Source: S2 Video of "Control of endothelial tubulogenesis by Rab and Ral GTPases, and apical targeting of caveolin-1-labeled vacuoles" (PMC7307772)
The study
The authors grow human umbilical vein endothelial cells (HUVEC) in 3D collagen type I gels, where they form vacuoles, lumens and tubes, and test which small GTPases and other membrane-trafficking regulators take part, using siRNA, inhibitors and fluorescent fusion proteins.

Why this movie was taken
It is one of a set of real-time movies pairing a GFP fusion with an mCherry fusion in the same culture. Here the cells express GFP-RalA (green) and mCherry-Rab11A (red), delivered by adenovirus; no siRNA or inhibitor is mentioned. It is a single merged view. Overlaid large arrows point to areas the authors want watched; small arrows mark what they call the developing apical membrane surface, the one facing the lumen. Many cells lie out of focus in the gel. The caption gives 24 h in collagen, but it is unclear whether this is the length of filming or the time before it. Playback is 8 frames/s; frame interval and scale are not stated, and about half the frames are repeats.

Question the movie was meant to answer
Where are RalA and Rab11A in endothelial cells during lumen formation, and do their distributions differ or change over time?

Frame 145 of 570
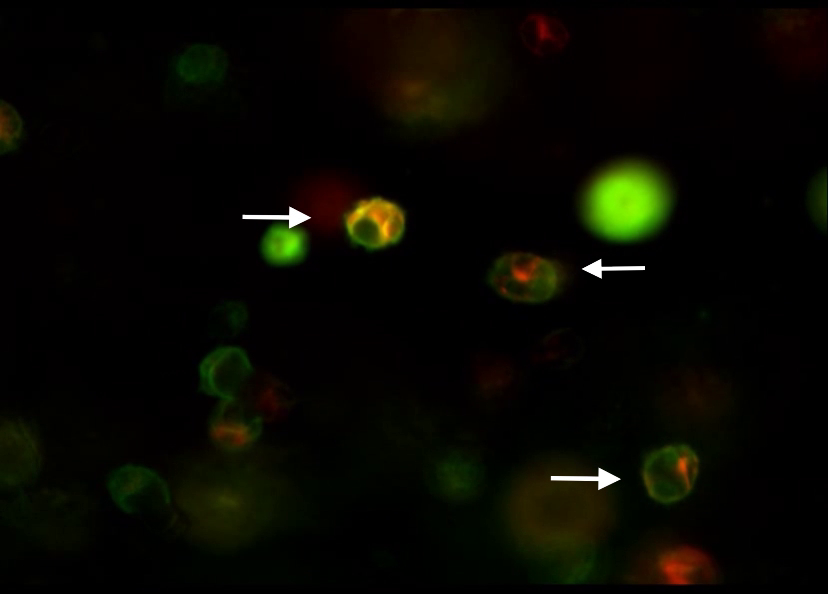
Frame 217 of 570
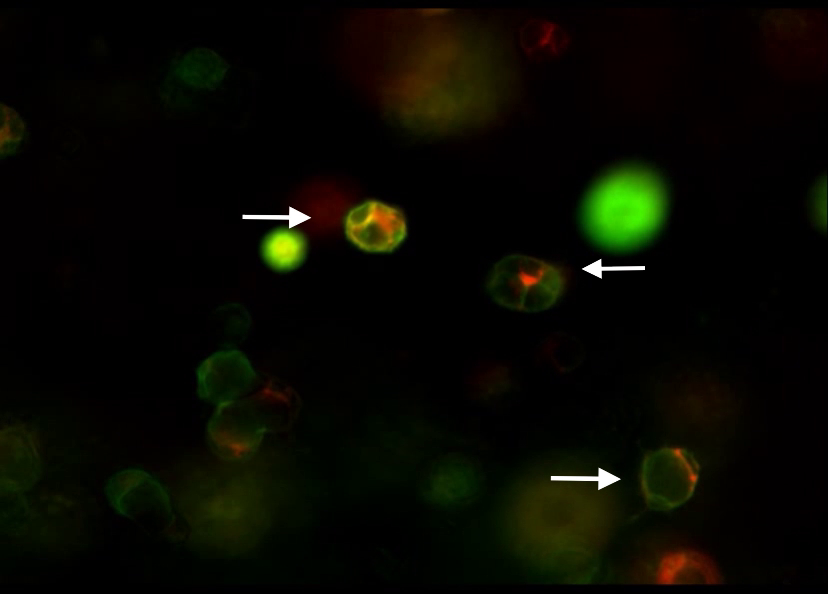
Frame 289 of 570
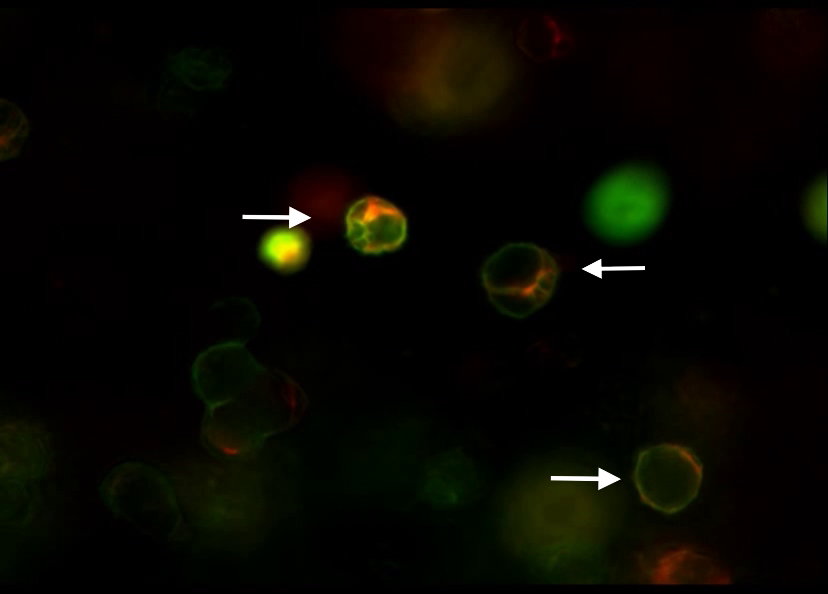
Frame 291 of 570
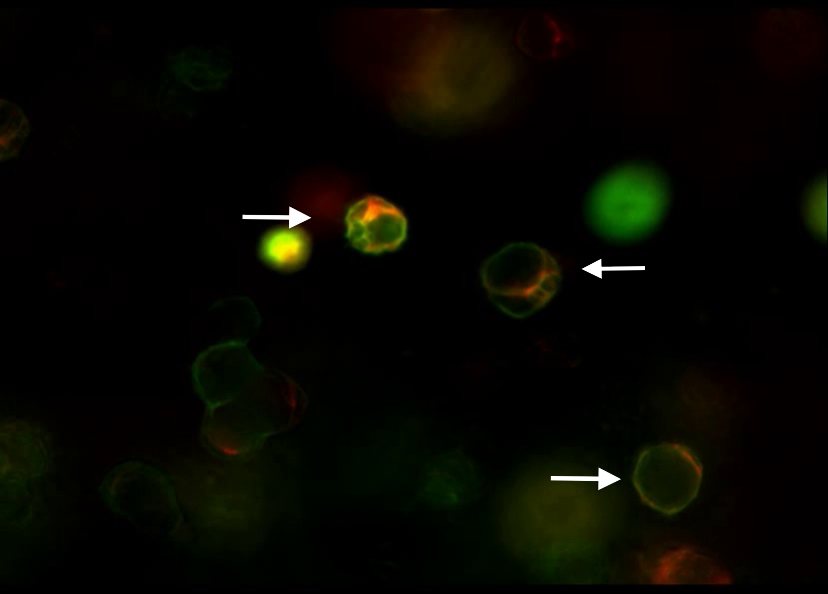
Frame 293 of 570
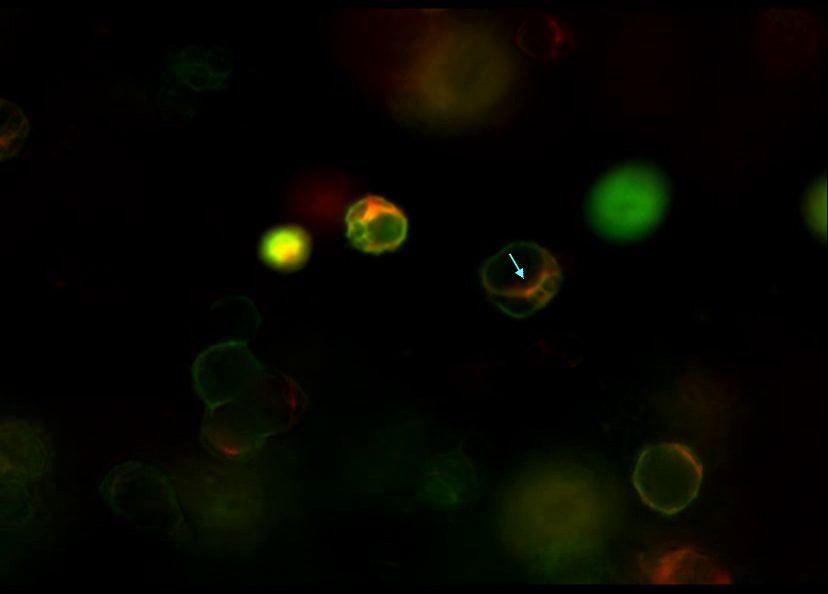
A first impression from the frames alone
Touching endothelial cells lose their dividing walls one after another and end as one wide chamber. The frames show separate RalA-lined profiles at 114 to 146. A side wall shortens by about 217, the wall to the upper cell draws back between 293 and 340, and a single outline remains by 403. It is known that endothelial cells join lumens into multicellular tubes. Serial opening of the whole apposed wall, between cells that each already hold a cavity, is an inference. It differs from vacuole fusion inside one cell, and the authors' arrows do not mark it. Outer walls stay visible while inner walls go, which argues against simple dimming, though one optical plane cannot prove fluid continuity or rule out cell-cell fusion.

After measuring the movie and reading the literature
Touching vessel cells lose their dividing walls
In one group of touching human vessel-lining cells, three walls between already hollow bodies disappear from view one after another, leaving a single outlined chamber, and a two-coloured pair in a second movie suggests that the cavities join without the cells themselves merging.

What cannot be tested comes first: these files have one plane and no tracer, nuclear or junction label, so fluid continuity and full loss of the walls in 3D remain inferred.

The unarrowed group left of centre begins as bodies of different label level: an upper green cell, an orange bottom cell and a red right-hand cell, with a dim green lobe appearing above. Each becomes hollow, and 3 of 3 walls between them then leave view in turn. The first opens at about frames 138-154, judged by eye: vacuoles gather at the contact, the rim gaps and a cup with bright tips remains. The second recedes as a free edge. Its ridge signal falls from 5.7 to 0.8 over 306-318 while the outer wall of the same cell stays near 10, although it had been weakening since about 260. The third goes almost at once: 8.7, 5.1, 1.7 in frames 391-393, with the lobe's roof and left wall unchanged and no splice. One outline remains to the end.

Label colour tests whether cells merged. In this group the sectors differ at first but converge by frame 403, in dim signal and fixed boxes, so the result is indecisive. A red and green pair in S4 is cleaner: after its wall goes at about 324-330, the sides measure 2.54 and 0.38 at 330, and 2.88 and 0.47 at 565. Yet the red side's ratio had fallen before the loss, the wall looked broad as if tilting, and the field jolts at 325. S1 and S3 show losses by eye, the latter a slow fade. S5 keeps its walls, so loss is not automatic.

The likeliest account, about 70%, is joining of neighbouring cells' cavities by opening of the walls. Focus or a partial opening (15%), cell fusion (8%) and one lobed cell (6%) remain. What opens the wall is untested.

The passages of the paper that I read discuss vacuole fusion and final multicellular tubes. Figs 9 and 10 show fixed two-nucleus lumens and a pair sharing a wall; the scheme in Fig 12 has no cell-cell step. Pressure-linked lumen fusion in epithelia and transfer between endothelial cavities in zebrafish are known. This is a new case of a known kind; its fresh parts are the live sequence, one abrupt opening and one pair whose colours stay apart.

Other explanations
(a) Wall tilting or leaving the focal plane, or only a partial opening with a rim out of plane: about 15%. For: one plane; gradual weakening of wall 2; broad wall and field jolt in S4; slow fade in S3. Against: lobe roof and left wall unchanged when wall 3 goes; three walls go at three times; no wall is seen to return for over 170 frames in S2.
(b) Cell-cell fusion: about 8%. For: walls lost; S2 colours converge. Against: S4 halves stay different for about 235 frames (1 pair). Bound label could mix slowly.
(c) One lobed cell whose vacuoles fuse, the authors' main theme: about 6%. For: vacuoles are seen in the bottom cell at 114-130; no nuclear label. Against: three bodies of clearly different red/green level early on (0.33, 1.4, 3.1 at frame 98). Whether the dim top lobe is a separate cell is least certain.
(d) Bleaching, splice or codec artefact: about 1%. Against: loss is local and field differences are ordinary.

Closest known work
Nearest opened: PMC12238380 (passages), live imaging of lumen fusion in MDCK cysts, pancreatic spheres and epiblasts, with fluid pressure proposed to rip apart the adhesion between cells separating lumens. Same: several lumens become one as separating contacts give way. Differs: epithelia, lumens lying between cells. PMC3899873 (passages), a model paper summarising Kamei 2006: quantum dots pass serially from the aorta into unlabelled vacuolar compartments of zebrafish intersegmental vessels by vacuole fusion. Same: joining of cavities of successive endothelial cells. Differs: in vivo, vacuoles, not a wide wall. Kamei 2006 itself was not opened. PMC5598984 (passages): same laboratory and assay, multicellular lumens in fixed images, no wall opening in the passages. Not opened, abstract openings only: PMC4728208, PMC8380458, PMC11550478, PMC3839925. What is left as new: a live sequence of wall losses between hollow HUVEC, one of them abrupt, and one two-coloured pair whose colours stay apart.

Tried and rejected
Rejected as sufficient: bleaching (inner against outer wall); splice (frame differences). Made less likely, not excluded: focus or tilt (but see wall 2 and S4); cell fusion (S4 for; S2 indecisive). Failed measurements: kymograph of wall 1 (right panel) because the cells move; ridge profile in S4, noisy and falling before the visible loss; fixed colour boxes in S2 after frame 403. S1, S3 and S5 were not measured. Real time cannot be given because the frame interval is unstated.

